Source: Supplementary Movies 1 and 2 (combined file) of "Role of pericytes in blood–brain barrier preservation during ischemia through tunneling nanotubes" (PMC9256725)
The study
The authors co-culture human brain pericytes, endothelial cells and astrocytes, and ask whether organelles pass between cell types and by what route, in normal conditions and after stress.

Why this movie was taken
It is part of the basic description of untreated pericyte-astrocyte co-cultures, early after seeding. Pericyte mitochondria were pre-stained with MitoTracker Deep Red, which depends on membrane potential (red). Astrocyte plasma membranes were pre-stained with CellMask Orange (shown blue); over hours this dye is internalised into vesicles by membrane turnover. Excess dye was washed out before mixing. Live widefield fluorescence, single panel, low light. The printed clock runs from 0 to about 55 min, about 7.6 s per frame if evenly spaced. No scale bar is visible. The caption does not say how this field relates to the separate Movies 1 and 2, and the exact time after seeding is not given.

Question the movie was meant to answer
How do pericyte mitochondria behave near astrocytes, and do any change cells; if so, where and through what kind of contact?

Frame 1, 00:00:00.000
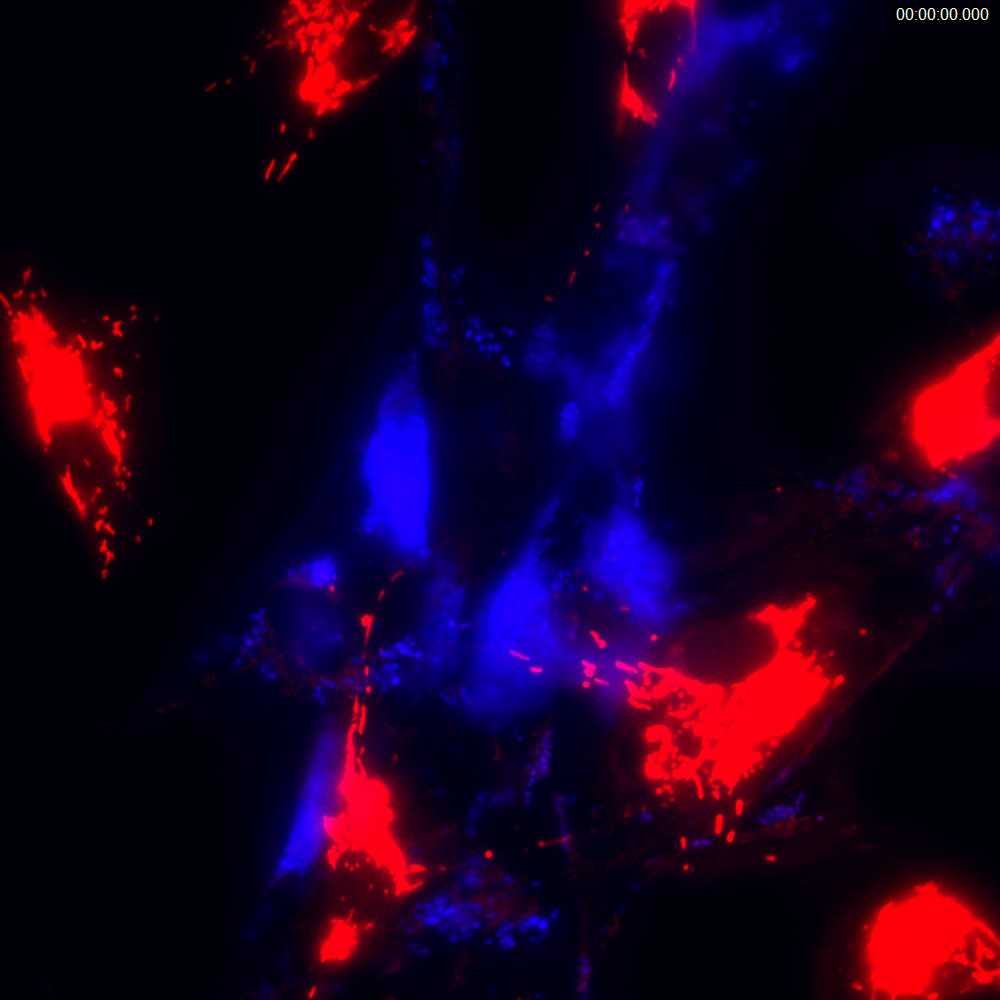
Pericytes and astrocytes share the outer side of the brain capillary wall, and here they are mixed to ask whether pericyte mitochondria can cross into astrocytes, and through what kind of contact. Mitochondria normally travel on microtubules, carried by kinesin and dynein; crossing would need a further route, such as an open-ended nanotube, or release and uptake.

The pericytes are polarised and apparently healthy: MitoTracker, retained according to membrane potential, fills dense networks around dark nuclei, with separate short rods toward the periphery. Three pericytes already reach into astrocyte territory. The lower one sends mitochondria in single file along a narrow process that curves toward an astrocyte body, as expected if they share a thin cytoskeletal track. The larger one to its right has a few rods lying ahead of its network, over another astrocyte. A third overlaps the uppermost astrocyte, and a widely spaced line of small mitochondria runs on from it along that astrocyte, probably inside a long, thin process. Widefield imaging cannot tell whether any of these lie inside an astrocyte or in a pericyte process above or below it.

The astrocytes carry CellMask both as broad signal over their bodies and as clustered puncta, so membrane turnover has probably begun moving dye into endosomes. Faint MitoTracker signal in astrocyte areas could be dye leakage, thin pericyte processes or earlier transfer. One frame cannot show transfer; the test is whether any mitochondrion moves out of a pericyte and stays with an astrocyte.

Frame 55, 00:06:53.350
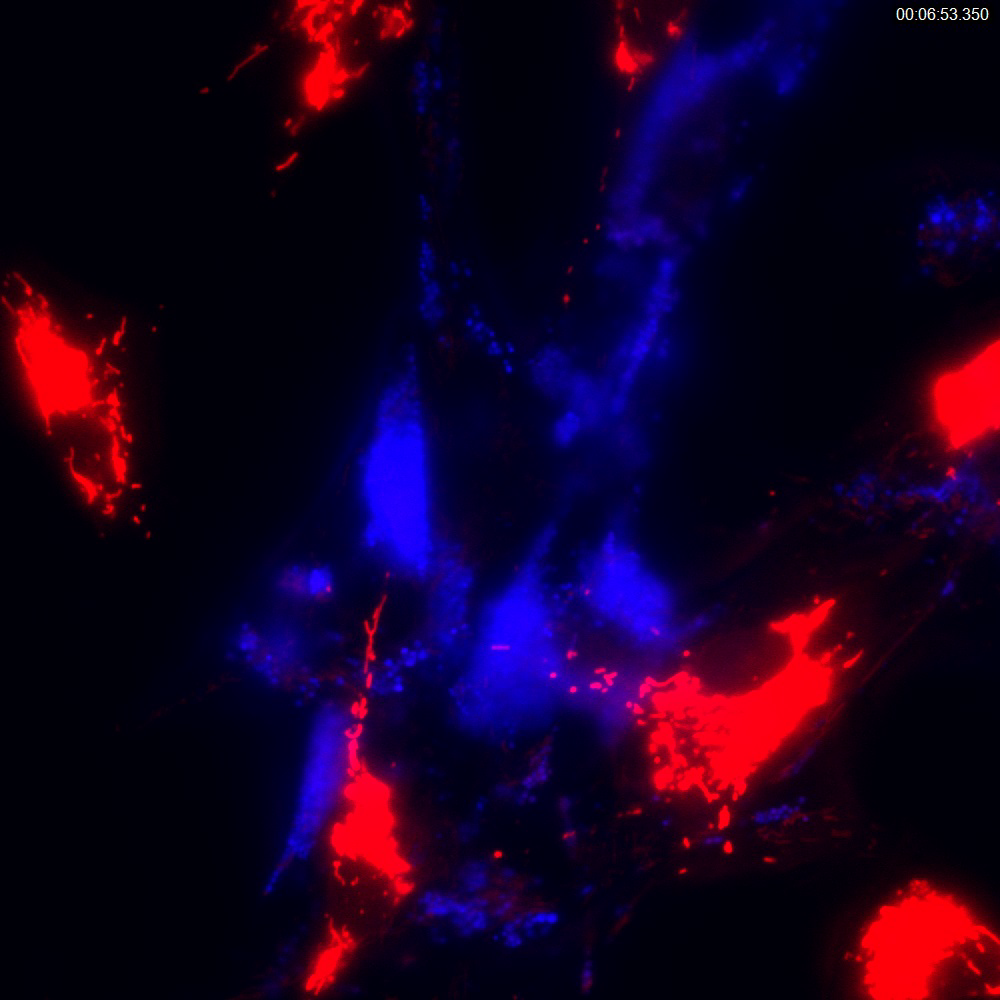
The pericytes are remodelling and moving their mitochondria within minutes, but none has clearly delivered one to an astrocyte. In the lower pericyte's process, the separate rods now form a more continuous, locally forked thread, probably through fusion, stretching or close alignment. Its tip still ends near the same astrocyte body, so reach has not increased.

Ahead of the larger pericyte's network, the rods lengthen, bend and regroup, then appear mostly as short rods and dots. Fission is possible, but rounding or tilting would look similar. One rod remains over the astrocyte, slightly farther from the network, which fits motor-driven transport but could equally occur in a pericyte process lying above or below.

The pericyte beside the uppermost astrocyte does two opposite things. Its body and network withdraw, yet in the last 90 seconds two mitochondria leave the retreating base and head outward to join the line left along the astrocyte. One covers about three of its own lengths in 15 seconds before slowing. Directed movement away from a retreating body needs a process that is still continuous with it and still carries a track; whether that process ends on, or opens into, an astrocyte is unresolved. Astrocyte CellMask puncta remain clustered, with little net redistribution.

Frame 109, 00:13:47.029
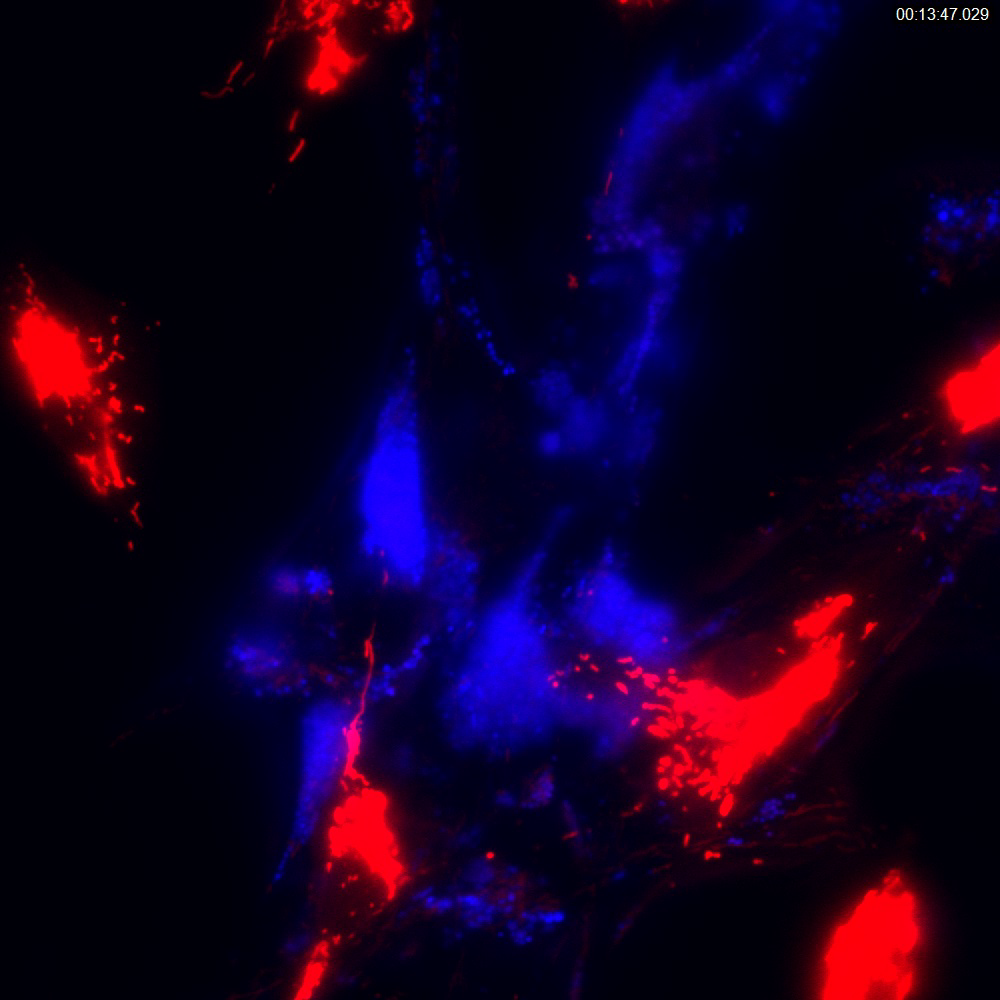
The pericytes keep moving mitochondria in and out of their processes at astrocyte borders, but still show no clear handover. In the lower pericyte, the thread has thinned and a short rod now lies separately ahead of it, overlapping the astrocyte's lower edge. Fission followed by forward transport would explain this, though a mitochondrion could simply have slid along the track; the overlap does not show entry.

The larger pericyte loosens its astrocyte-facing network into short rods and takes back its farthest outpost. The rod that lay over the astrocyte separates into two, touches again, and between about 11 and 12.5 minutes travels several of its own lengths back to the others at the astrocyte's edge. That return fits transport along a track in an overlying pericyte process better than a mitochondrion received by the astrocyte.

The pericyte beside the uppermost astrocyte has nearly left the field, but its line of mitochondria stays behind, now as a rod along the astrocyte's border and a small cluster farther on. The astrocyte has extended toward them, so the two now lie closer. The lowest pericyte quickly becomes spindle-shaped, probably by cytoskeletal contraction, and mitochondrial signal stays strong, arguing against widespread depolarisation.

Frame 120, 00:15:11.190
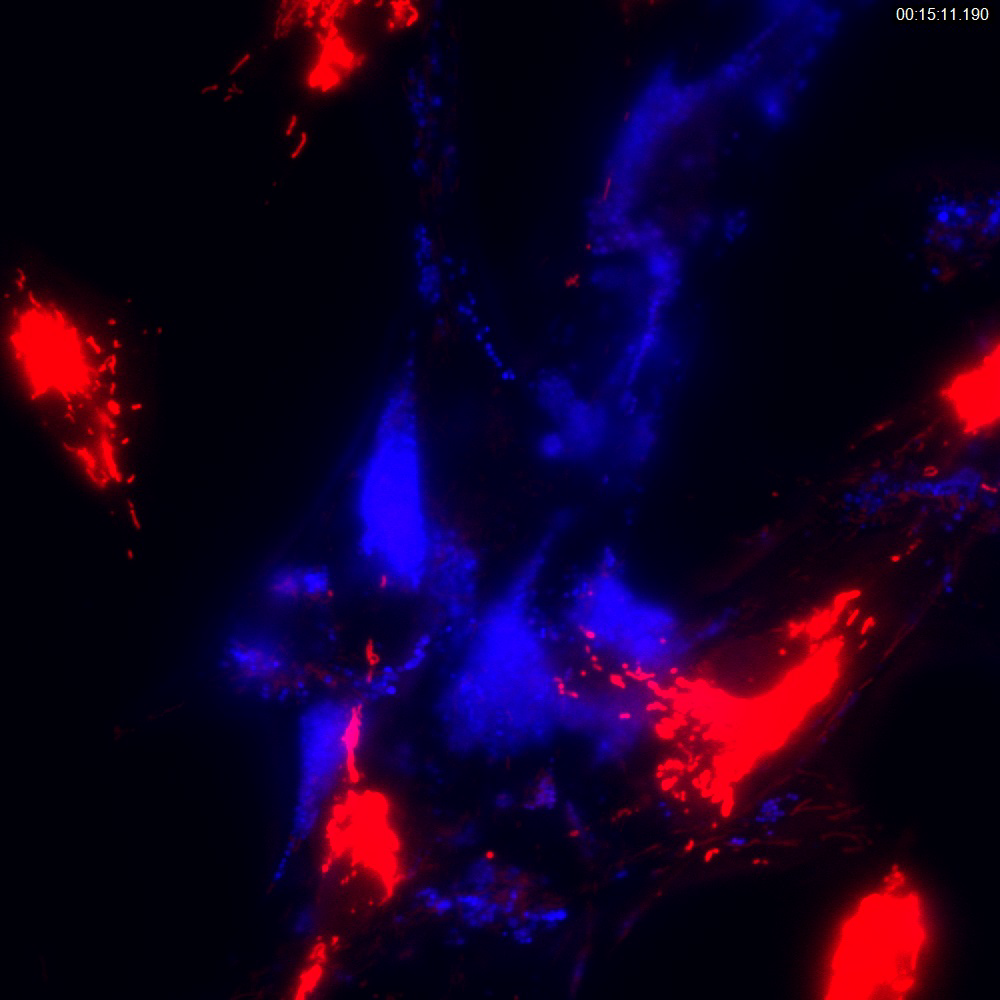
The lower pericyte is breaking its mitochondrial thread into separate pieces rather than pushing it farther toward the astrocyte. The base condenses near the cell body, a small bent piece is left midway, and a gap opens between them. Fission or sliding apart along the track could do this; the process membrane is unlabelled, so the gap does not show that the process itself broke. The rod at the astrocyte's lower edge is now only a dot and has gone no deeper, which weakens the case for forward delivery there.

The larger pericyte keeps rearranging its short mitochondria at the astrocyte border. A few now lie along the lower edge of the upper astrocyte, a shift of a few organelle lengths, compatible with motor transport in an overlying process. At its far end the network loosens too, so this remodelling is not specific to astrocyte contact.

Beside the uppermost astrocyte, the rod on its border and the small cluster farther on largely hold their places although the pericyte body has now left the field. Both belong to the line that ran from that pericyte, and the rod includes mitochondria seen leaving its base some nine minutes earlier, so they are of pericyte origin; which cell now holds them is not shown.

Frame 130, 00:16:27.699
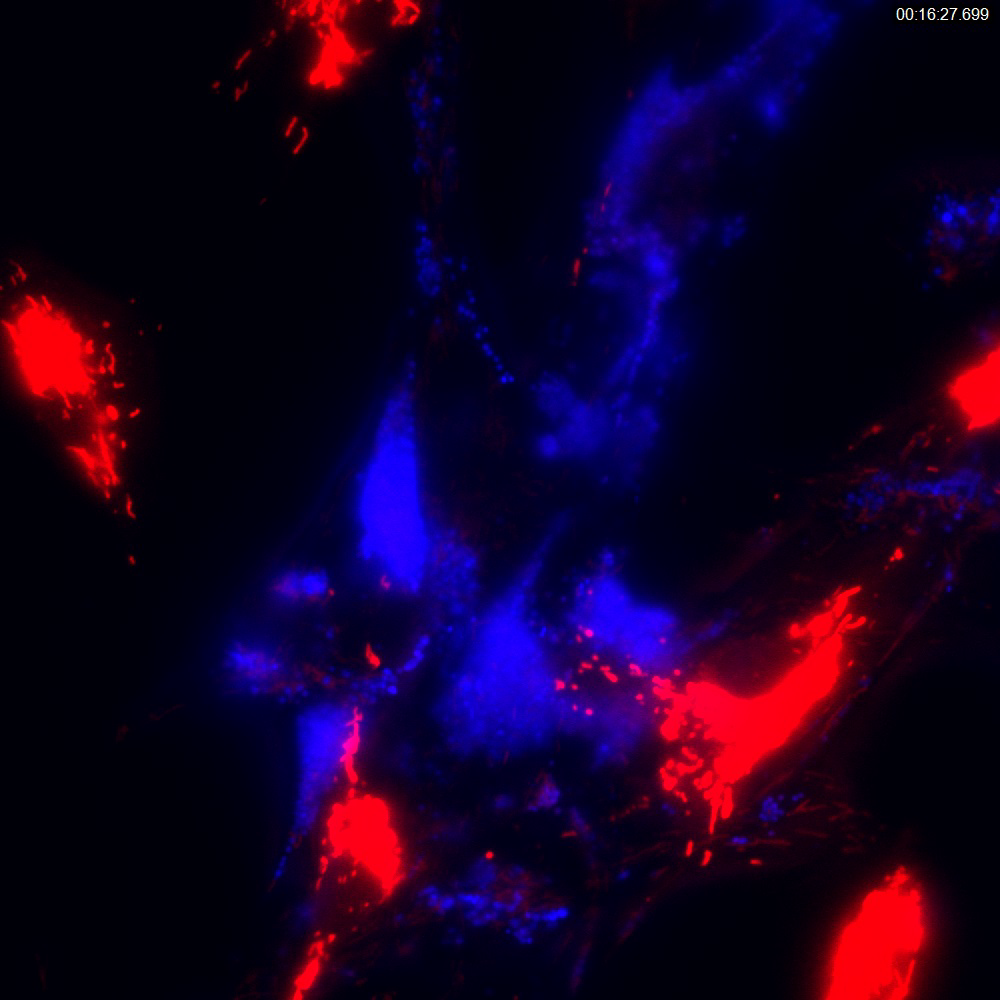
The pericytes are reshaping mitochondria locally at the astrocyte borders rather than sending them onward. In the lower pericyte's process, the stranded midway piece shortens from a bent loop into a compact body but stays where it was, neither rejoining the thread nor advancing. It behaves like a paused or tethered mitochondrion. The dot at the astrocyte's lower edge also persists without going deeper.

The larger pericyte's border mitochondria become more separate and dot-like, with wider gaps from the network. Fission and short motor-driven moves are plausible, but rods tilting out of the focal plane would look similar. They remain near the astrocytes' edges, so entry is still unproven.

Beside the uppermost astrocyte, a small curled mitochondrion straightens into a rod and shifts by about its own length. It was part of the line strung out by the pericyte that has since left the field, and it still holds MitoTracker and changes shape, which suggests an intact organelle. It may lie in that cell's unlabelled trailing process or already belong to the astrocyte.

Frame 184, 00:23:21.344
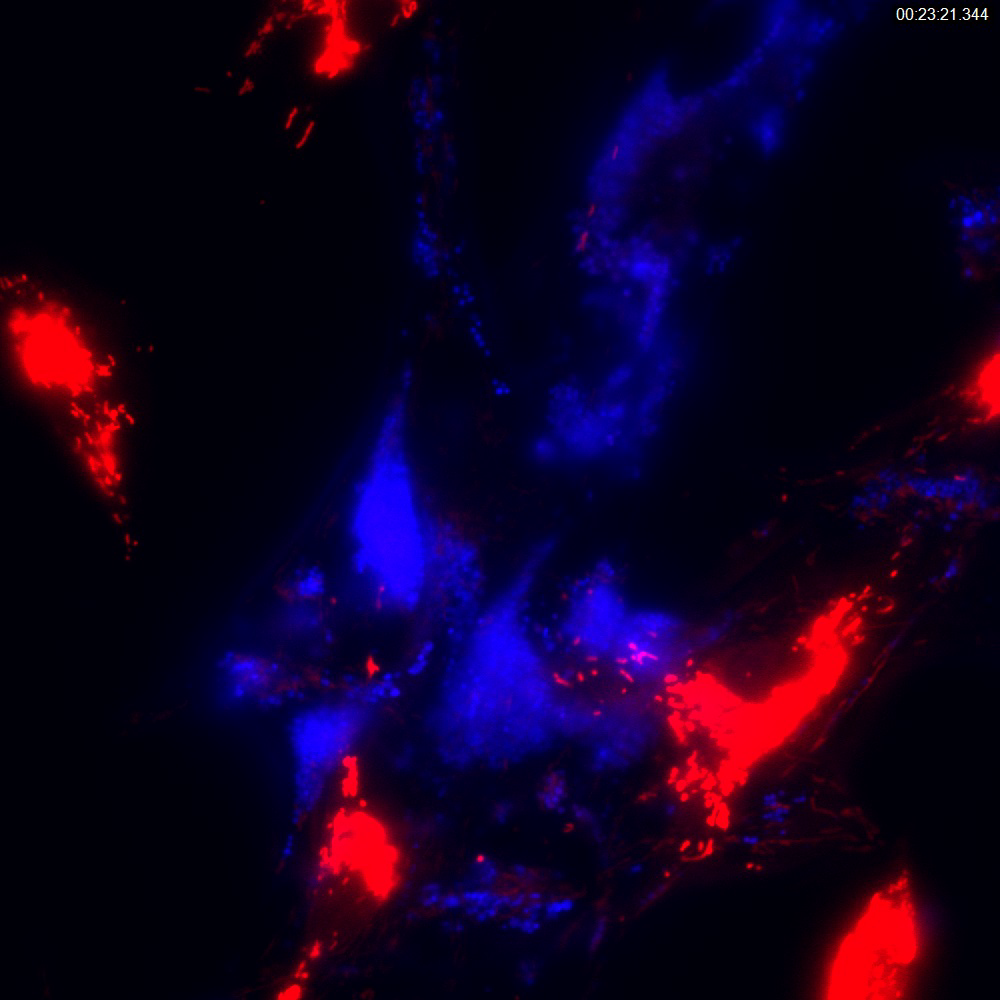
The lower pericyte is withdrawing its mitochondrial thread from the astrocyte: the end near the astrocyte falls back toward the cell body, mostly in the second half of the interval, leaving a short stub. A small mitochondrion stays behind over the astrocyte for about three minutes after the thread has passed, then is lost from view, so left-behind organelles here need not be lasting. The midway piece stays almost in place and does not follow the thread. The dot at the astrocyte's lower edge becomes a short rod and stays there as that edge shifts downward. This fits attachment to, or residence in, the astrocyte, but an overlying pericyte process could do the same.

Ahead of the larger pericyte, mitochondria regroup late into a small branched cluster over the upper astrocyte's edge, while the gap from the network widens. Motor-driven clustering is likely; entry is unproven.

Beside the uppermost astrocyte, rods left by the departed pericyte travel several of their own lengths along its border, back in the direction that pericyte went and opposite to the astrocyte's own slow drift. That requires active transport on a cytoskeletal track, most simply one in the pericyte's trailing process.

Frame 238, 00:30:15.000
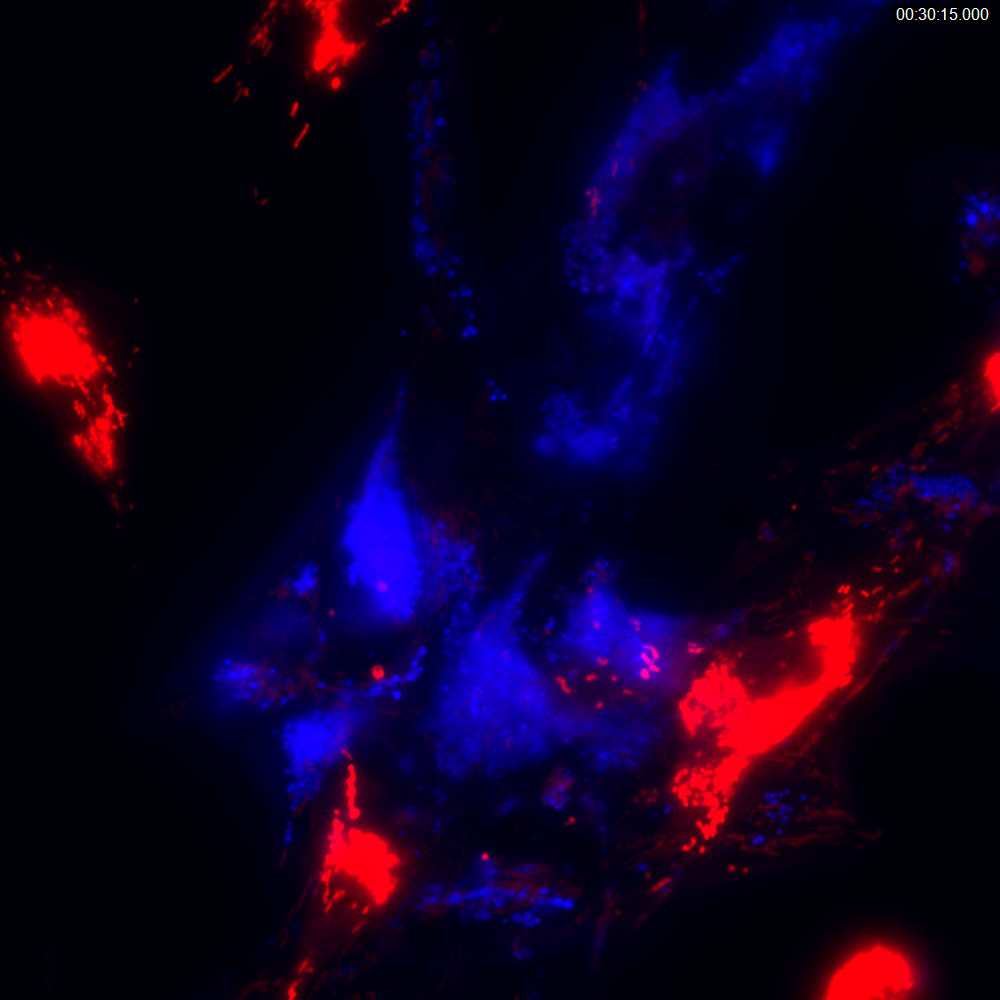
The lower pericyte sends a mitochondrion out over the neighbouring astrocyte and takes it back within about a minute. Near 28 minutes a short body leaves the tip, covers roughly three of its own lengths in about 15 seconds, pauses, then retraces the same line and is lost at the tip. Rapid two-way travel fits a motor track continuous with the pericyte, so overlap with this astrocyte is not entry. The thread's withdrawal has otherwise stopped, and a small rod now sits at its tip.

The larger pericyte draws its network back from the upper astrocyte into a rounded edge, while the cluster over that astrocyte stays behind and changes from a branched patch to a row of short, curled pieces. It is a transfer candidate, but a few rods still lie in the gap, so an unlabelled pericyte process could bridge it. At the astrocyte holding the persistent dot, the lower edge moves past the dot, which now lies farther inside the outline but has itself barely moved.

Beside the uppermost astrocyte, new small mitochondria appear from about 26 minutes in a line between the side where its pericyte left and the older rods. Arrival along a lasting process is likely, though some may come into focus. The lowest pericyte retracts its pointed end and rounds up, still brightly stained.

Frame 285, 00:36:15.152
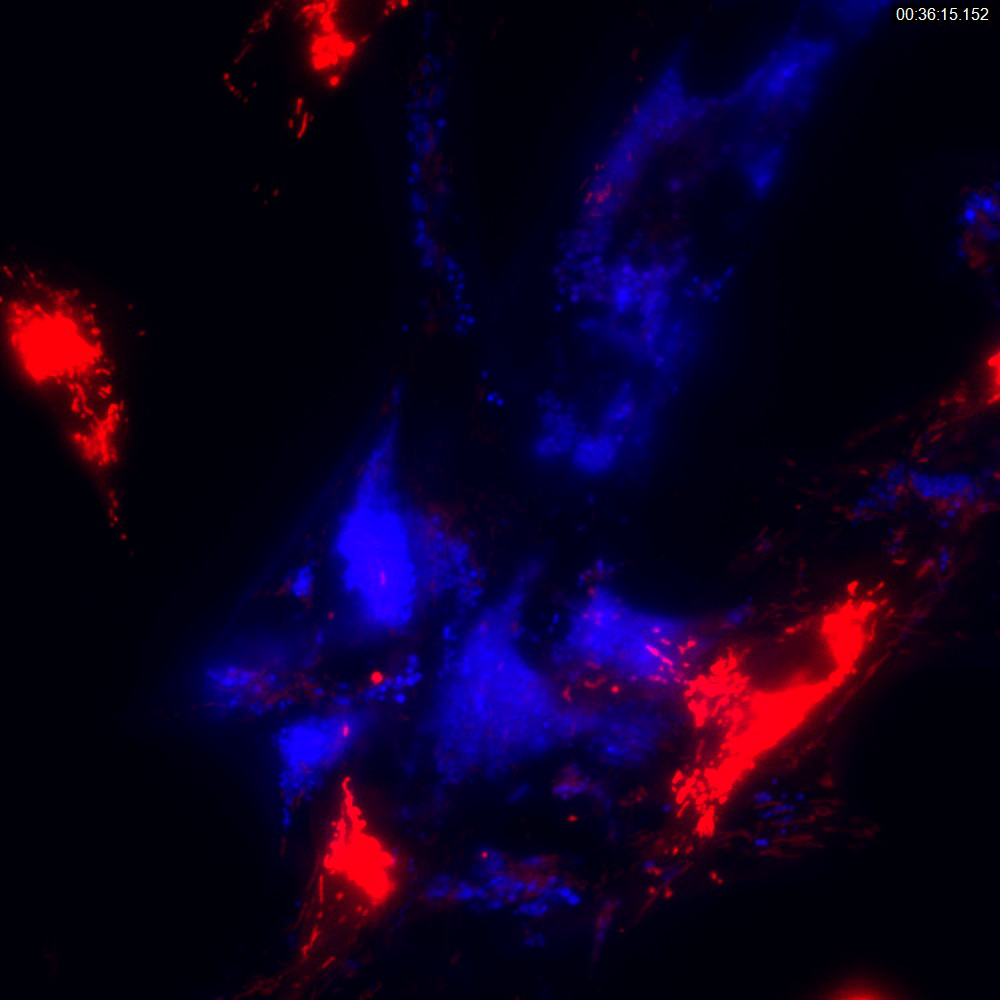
The lower pericyte leaves a mitochondrion at the astrocyte it touches, the clearest candidate handover so far. Within about two minutes, a rod separates from the tip of its thread and advances about two of its own lengths onto the astrocyte, while the thread falls back. Over the next four minutes it becomes more compact and drifts about one length back, but does not rejoin. Fission followed by forward transport is likely. Because it lies on the line along which another mitochondrion recently went out and returned, it may still be in the same unlabelled pericyte process, and entry is not shown.

The larger pericyte's rounded edge loosens into rods that extend toward the stranded cluster, whose pieces straighten and line up with them. The narrowing gap suggests a shared process and weakens that cluster as a transfer candidate. In the neighbouring astrocyte, the persistent dot elongates into a rod along the cell's long axis without leaving its place; the midway piece still has not advanced.

Beside the uppermost astrocyte, more small mitochondria now fill the line from the side where its pericyte left, and they gather with the older rods over the astrocyte's border. This is the largest accumulation of pericyte mitochondria on any astrocyte so far, but a line that still leads back toward their source argues for a shared process rather than completed transfer.

